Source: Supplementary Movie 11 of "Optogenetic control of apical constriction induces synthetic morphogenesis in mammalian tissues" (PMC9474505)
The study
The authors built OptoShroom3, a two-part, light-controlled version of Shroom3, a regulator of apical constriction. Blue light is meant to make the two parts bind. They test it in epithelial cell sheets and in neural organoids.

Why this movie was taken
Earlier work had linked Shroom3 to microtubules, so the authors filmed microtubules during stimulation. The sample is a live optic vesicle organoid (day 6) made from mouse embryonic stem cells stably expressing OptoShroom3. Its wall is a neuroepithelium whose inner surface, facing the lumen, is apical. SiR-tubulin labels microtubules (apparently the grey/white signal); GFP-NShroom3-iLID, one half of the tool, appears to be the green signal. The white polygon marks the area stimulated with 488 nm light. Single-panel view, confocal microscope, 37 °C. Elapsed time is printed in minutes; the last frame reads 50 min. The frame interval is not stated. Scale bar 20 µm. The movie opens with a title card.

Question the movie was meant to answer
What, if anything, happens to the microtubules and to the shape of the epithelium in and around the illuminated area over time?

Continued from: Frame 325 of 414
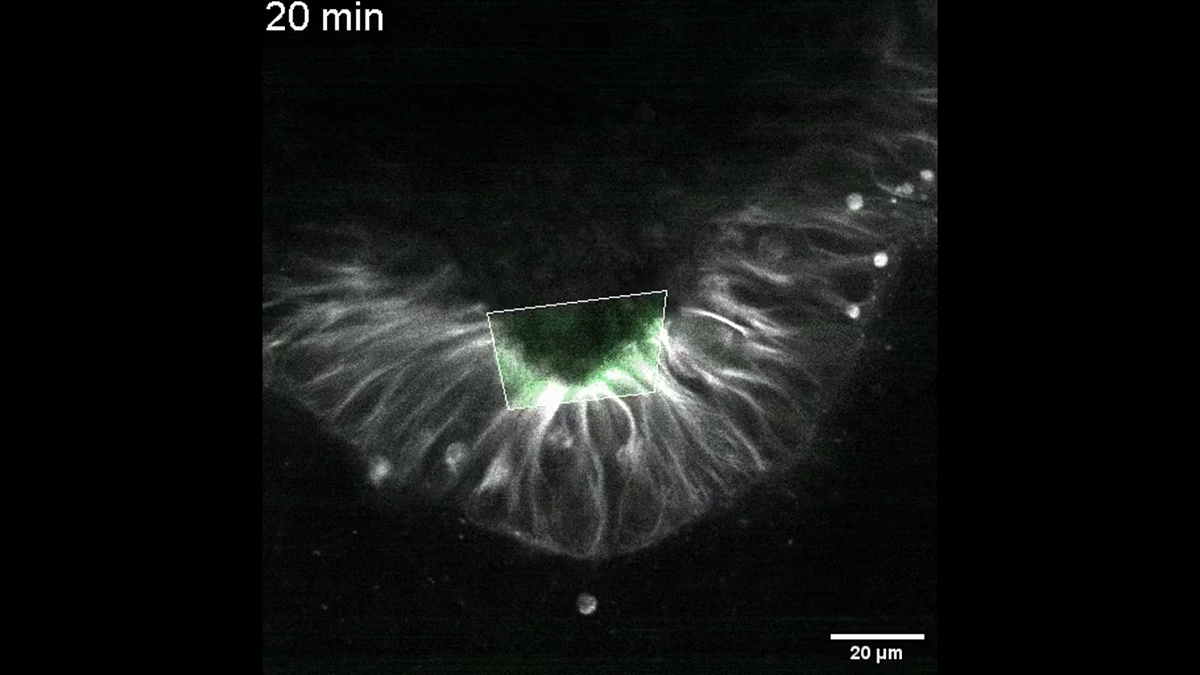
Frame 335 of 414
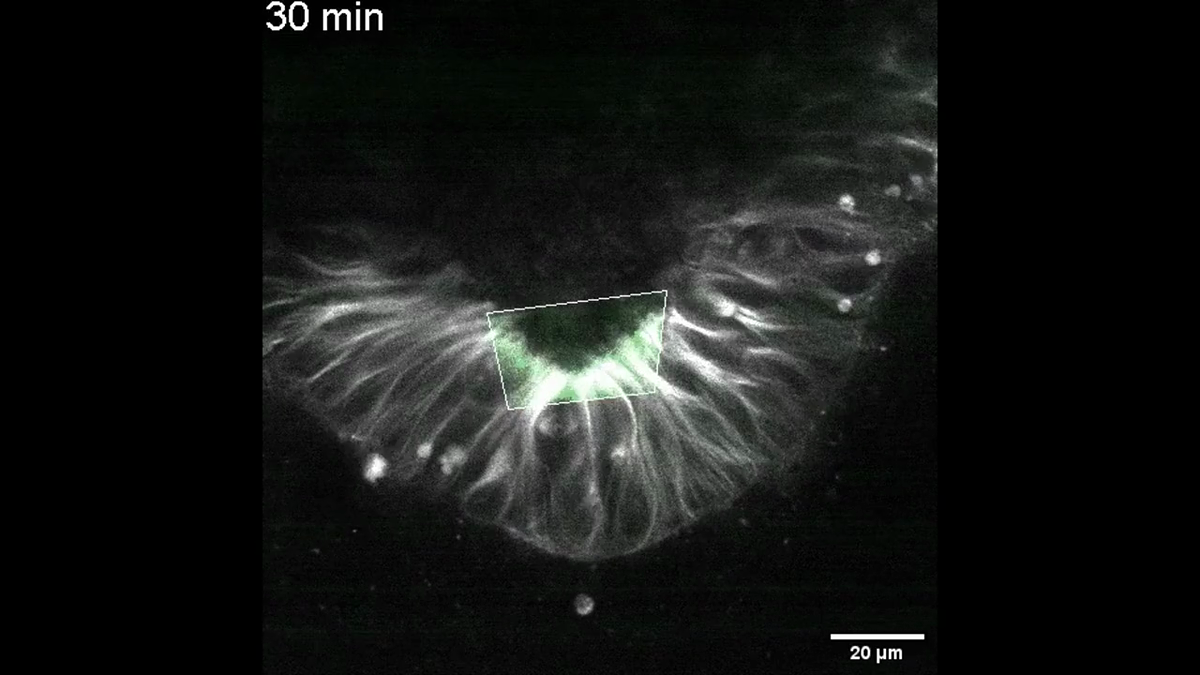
The stimulated neuroepithelium responds over minutes, as expected if recruited Rho kinase must activate myosin II and the cells then slowly reshape. The apical surface at the fold advances about 3 µm in total, roughly 1.5 µm in each five-minute step. The basal outline and the particle outside move less than 1 µm, so cell elongation explains this better than drift.

Both unlit flanks draw toward the fold: relative to the surrounding matrix, the apical tissue on each side moves about 1.5–2 µm foldward, mostly before 25 min on one flank and spread over both steps on the other. Basal tissue on the second flank moves only about 1 µm. A larger apical than basal shift fits apical tension pulling on neighbours, though passive deformation remains possible.

The microtubules stay continuous and apicobasal. The large "hook" now resolves into a bundle continuing basally beside a separate tubulin spot, so my reading of one persistently hooked bundle was probably wrong. The paired spots below the polygon become a lens-shaped body with brighter ends about 6.5 µm apart, much like the spindle-like body seen at rest, so a mitotic spindle is likely.

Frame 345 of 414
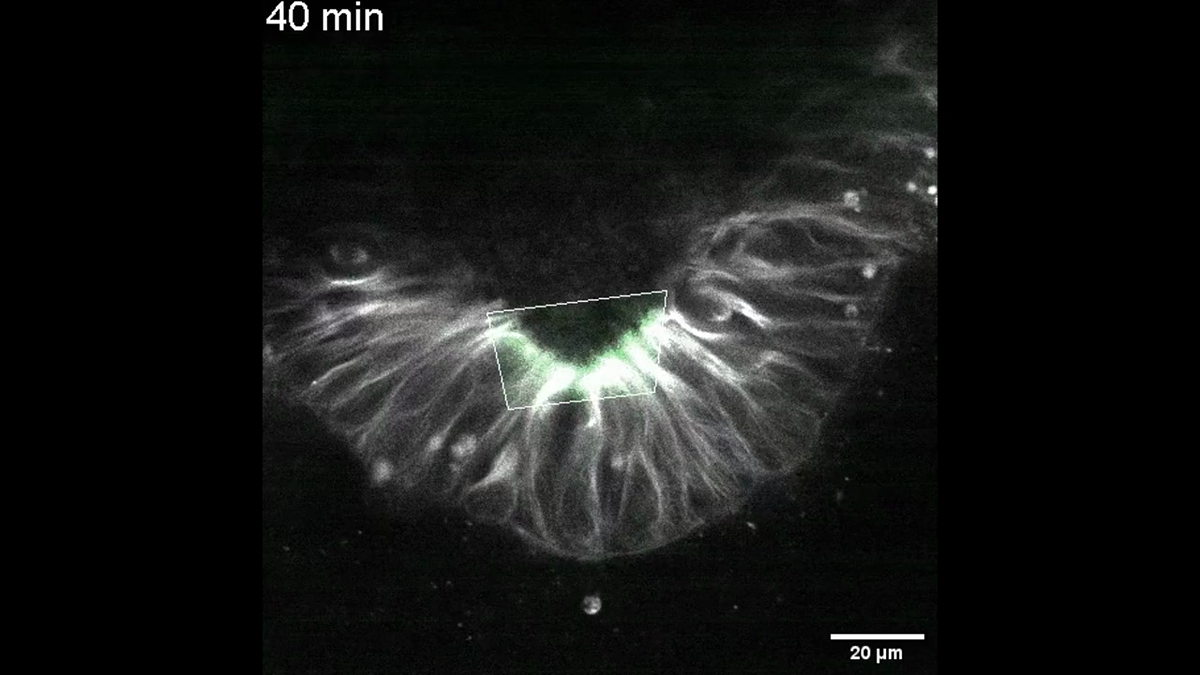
The stimulated cells keep elongating, but more slowly: the apical surface at the fold advances another 1 µm, nearly all by 35 min, while the basal outline holds its depth. The outside particle moves sideways but not toward the lumen, so drift does not explain the gain. Tubulin-rich spots along the basal flank dim, however, so part of it may come from a changed section plane.

As GFP-NShroom3-iLID sharpens into a rim along one side of the lit lumen, the tubulin beneath it fuses into broad, dense wedges. Narrowing apices that crowd their microtubules would do this, but the signal is saturated there, so neither density nor individual bundles can be judged. Farther basally, a thick bundle is replaced by finer apicobasal ones, probably partly by the focus change.

Below the polygon, the paired spots are most distinct at 35 min, about 7 µm apart across a clear cell, then vanish; this favours a spindle, though no daughters are seen. On both flanks, bundles progressively curve around rounded spaces, one holding a spindle-like body, which suggests that unstimulated progenitors keep preparing for division.

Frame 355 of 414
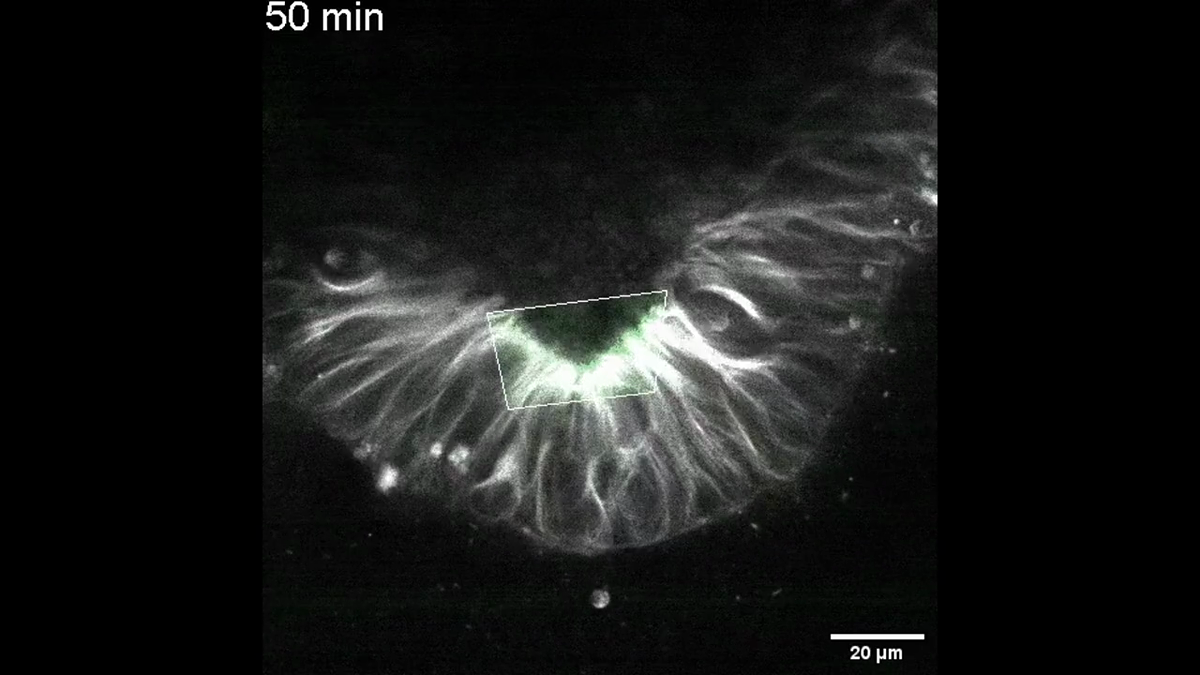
The stimulated neuroepithelium stays elongated but gains no more height, so contraction is probably balanced by tissue resistance. The apical surface at the fold holds while the basal outline moves about 1.3 µm toward the lumen by 45 min, leaving the wall near 41 µm. The outside particle beneath the fold moves the same distance, yet matrix specks beside the organoid do not move inward. The base of the fold and the matrix attached to it are therefore probably being displaced together, rather than the whole sample drifting.

Beneath the GFP-NShroom3-iLID rim, microtubules persist as a dense apical band, its wedges now partly resolving into fine apicobasal strands. Farther basally, a tubulin spot at 45 min is replaced by a branched cap over a probably nuclear oval by 50 min, consistent with remodelling around a nucleus or a focus shift.

Beside the polygon, a clear cell widens mostly after 45 min, and flanking bundles bow around it. Its tubulin hook becomes a faint, separate body, which favours mitotic rounding, though no spindle is resolved.

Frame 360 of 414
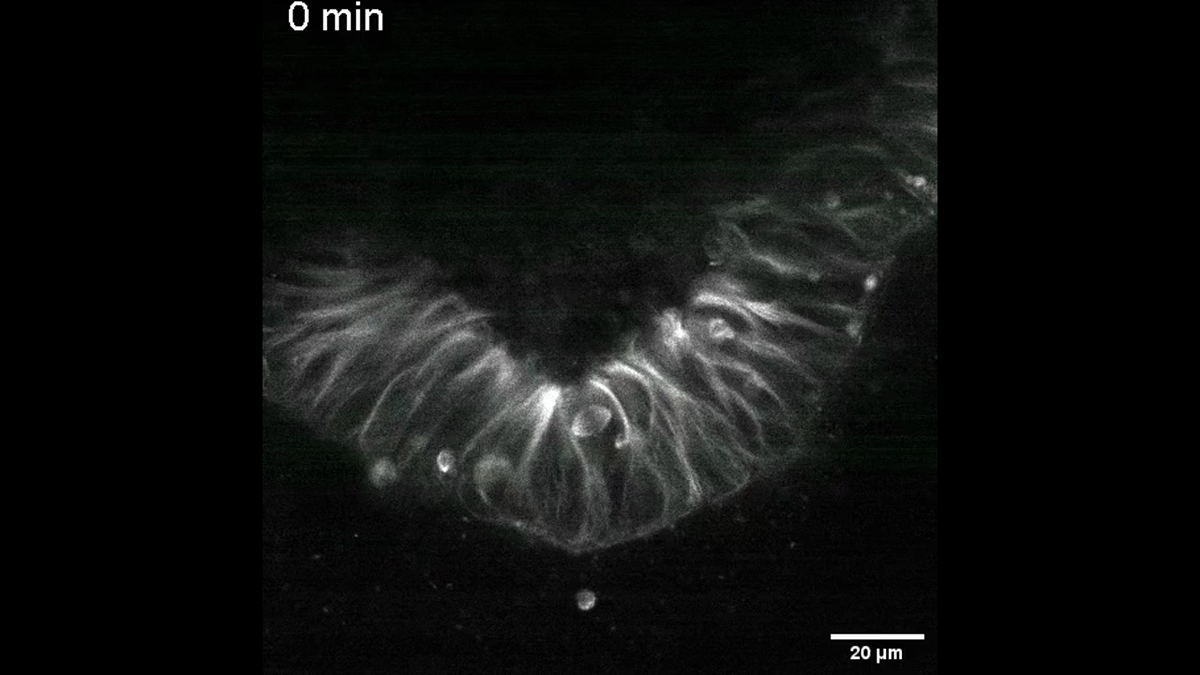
The neuroepithelium has not sprung back: the clock resets to 0 min, so this is another replay, and the loss of GFP-NShroom3-iLID signal says nothing about OptoShroom3 dissociating.

Set side by side, the end state shows cells at the fold about 41 µm tall against 36 µm at rest. The basal outline and outside particle sit at nearly the same depth at both times, so net drift toward the lumen does not explain the gain. At matched levels the lumen is also roughly 13–20 µm narrower, partly because its floor has risen and partly because the flanks have closed in, as expected if apical tension draws neighbouring tissue inward, though a different section plane could contribute.

Separate apical bundles at rest have become a nearly continuous, dense band over an intact apicobasal array. SiR-tubulin is also about 35–45% brighter on the unstimulated flanks, so continued dye uptake or focus probably adds to any crowding in narrowed apices. The lit band itself is saturated, and brightness cannot show that light increased microtubule polymer.

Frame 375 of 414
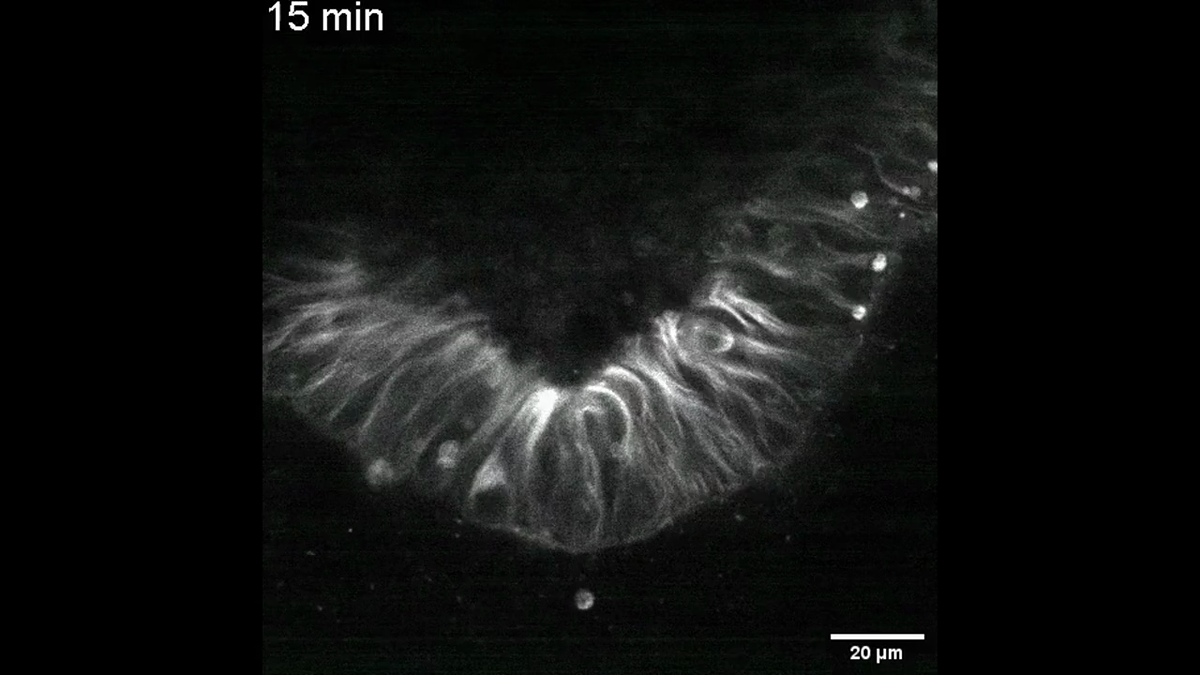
The unstimulated neuroepithelium holds its height again in this third pass through the first 15 minutes: at the fold, the apical surface, basal outline and outside particle all keep their depth. Microtubule remodelling is confined to single cells.

The spindle-like body has gone by 10 min, yet the bundle arching beside it stays curved through 15 min, so its bend does not depend on that body being visible in this plane. The flank's microtubule rim and the basal tubulin cap instead form stepwise, over three successive time points. The cap goes from a hazy round body to a dense wedge on the apical side of a dark oval, as expected if microtubules gather between a nucleus and the apical centrosome, though no centrosome is marked.

Tubulin-rich spots along the basal flank also sharpen progressively, which suggests slow focus drift before the light. Some of this apparent remodelling, and of the later differences from rest, may therefore be tissue entering the plane.

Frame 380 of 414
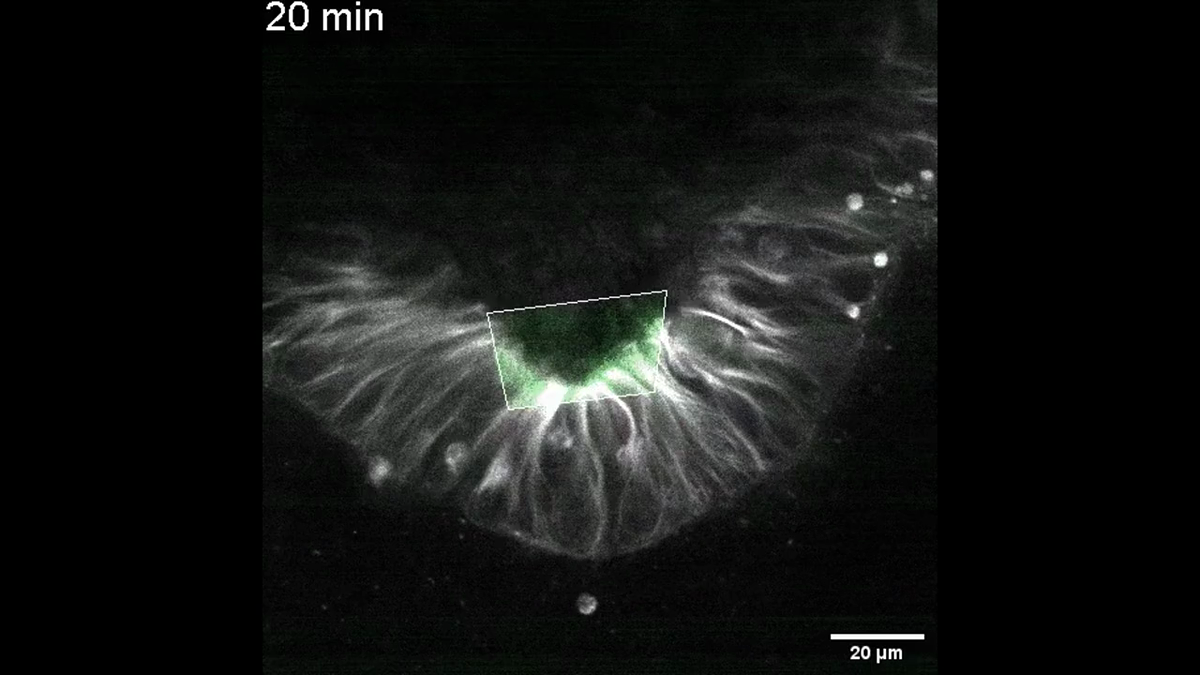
The apical ends of the fold cells have just come under blue light, so OptoShroom3 should be pairing there, and the surrounding tissue has already begun to close in. The apical surface at the fold rises by only about 1 µm, and the basal outline and outside particle both move outward about 1 µm, so thickening itself is barely established. The lumen, however, narrows by about 6 µm, chiefly because one flank's apical tissue slides about 3 µm foldward relative to the matrix while its basal side does not. Apical tension would produce such shear; a plane shift at the start of stimulation is the main rival.

The microtubules of the lit apices look suddenly brighter, with a step at the polygon's edge, which is probably an imaging effect. Elsewhere bundles become crisper on both unstimulated flanks as well as below the polygon, where they now trace large, probably nuclear, ovals. The large arched bundle stays bent within its partly illuminated cell, so the light has not straightened every bundle.

GFP-NShroom3-iLID is still diffuse through the apical tissue rather than a thin rim, so junctional localisation cannot be judged at this time.

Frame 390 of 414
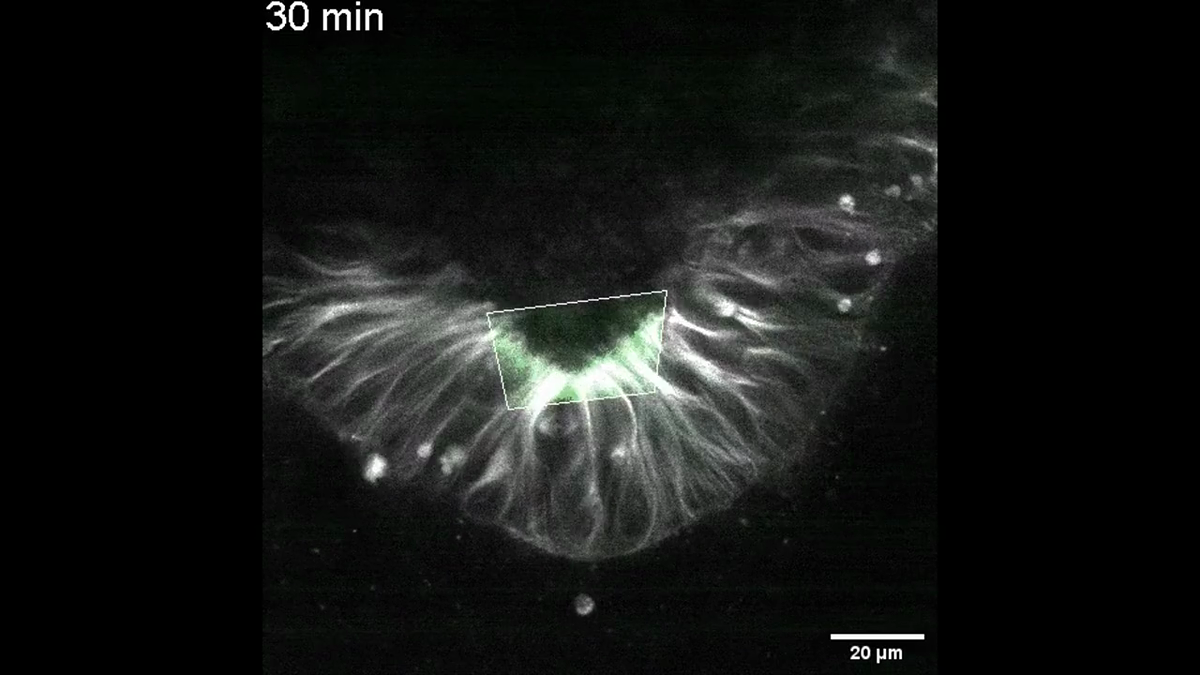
The stimulated cells are lengthening into the lumen, as expected if OptoShroom3-driven contraction narrows their apices. Between 20 and 30 min the apical surface at the fold advances about 3 µm while the basal outline and outside particle move less than 1 µm. The lit sides of the lumen also close in by about 6 µm, which suggests that neighbouring lit apices are being drawn together, although individual apices cannot be resolved. GFP-NShroom3-iLID has not clearly gathered along the lumen by 30 min, so this movie gives no sign that its accumulation leads the response.

Within the polygon, hazy apical tubulin resolves into dense, nearly parallel strands. The arched bundle opens into a gentler curve by 25 min, so I was too quick to dismiss straightening; elongation could pull it straighter, but focus remains a rival explanation.

On the unlit flank, a sharp bundle is gone by 25 min and a compact tubulin body appears by 30 min. Farther along this flank, two bright tubulin spots about 6.5 µm apart face each other in a rounded cell at 25 min and fade by 30 min, probably the poles of a spindle. Basal particles there shift nearly 2 µm toward the fold, about half of it shared with the matrix and hence drift.

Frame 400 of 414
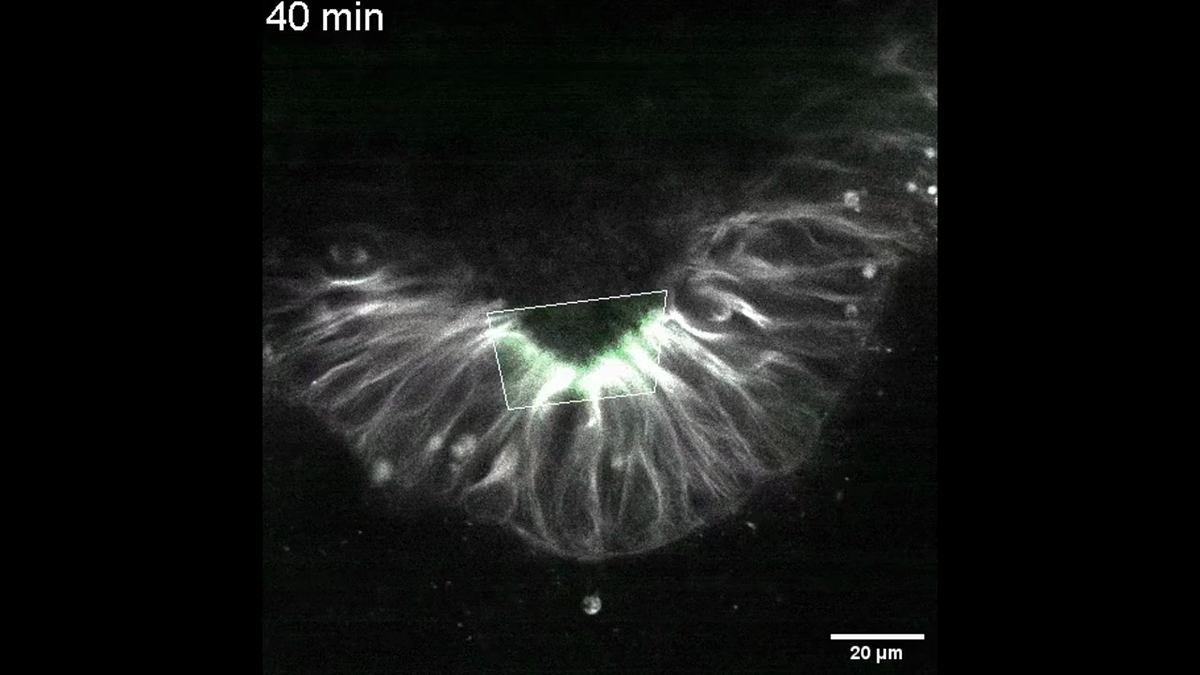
The stimulated cells gain only a little more height, so contraction is probably meeting growing tissue resistance. The apical surface at the fold rises by about 1 µm, mostly by 35 min, while the basal outline keeps its depth and the outside particle moves sideways. GFP-NShroom3-iLID forms a clearer rim along one side of the lit lumen, where its contrast over deeper cytoplasm roughly doubles by 40 min. On the other side, where tubulin is sparse, it only fades with the deeper signal, and dense saturated tubulin hides GFP beneath the rim, so true condensation at the junctions is not established.

Beneath the rim, dense tubulin wedges broaden as if apices were crowding. The arched bundle fades by 35 min and is gone by 40 min, so its eventual straightening cannot be claimed. A bright stub ending in a knob appears just basal to the polygon by 40 min as the nearby paired spots vanish; without separating daughters, a focus shift is as likely as mitosis.

On the unlit flanks, one rounded cell with paired tubulin spots about 6 µm apart appears at 35 min and persists, favouring mitosis. On the other flank, bundles bend around a widening clear space, so this curvature needs no direct light.

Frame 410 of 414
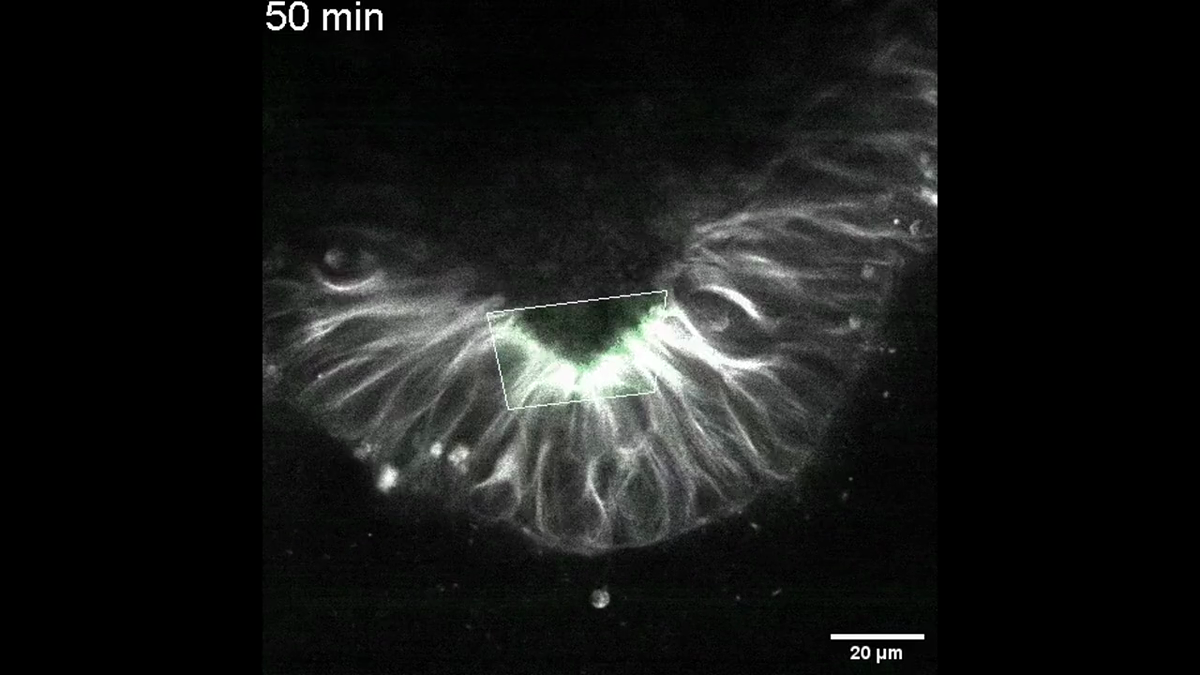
The stimulated neuroepithelium holds its shape: the lumen stays V-shaped, with its floor within about 0.5 µm of the same depth, so contraction is probably balanced by tissue resistance. The basal outline rises by about 1.3 µm and the outside particle beneath it by the same amount, while matrix specks beside the organoid do not rise. The base of the fold probably moves inward with its adjoining matrix, shortening the wall by at most about 1 µm.

The lit cells keep dense tubulin beneath the GFP-NShroom3-iLID rim. The knobbed stub dims by 45 min and is replaced by fine apicobasal strands by 50 min, while the basal spot spreads into a branched cap over a probably nuclear oval. Gradual remodelling or a focus shift fits both.

Beside the polygon, the clear cell broadens mainly after 45 min and the bundles on either side part around it, as expected if mitotic rounding pushes neighbours aside. On the far flank, the rounded cell keeps its paired tubulin spots through 45 min; by 50 min one is bright and its partner faint but still facing it, as when a spindle tilts out of the plane. No daughters have separated in the 15 min it is visible.

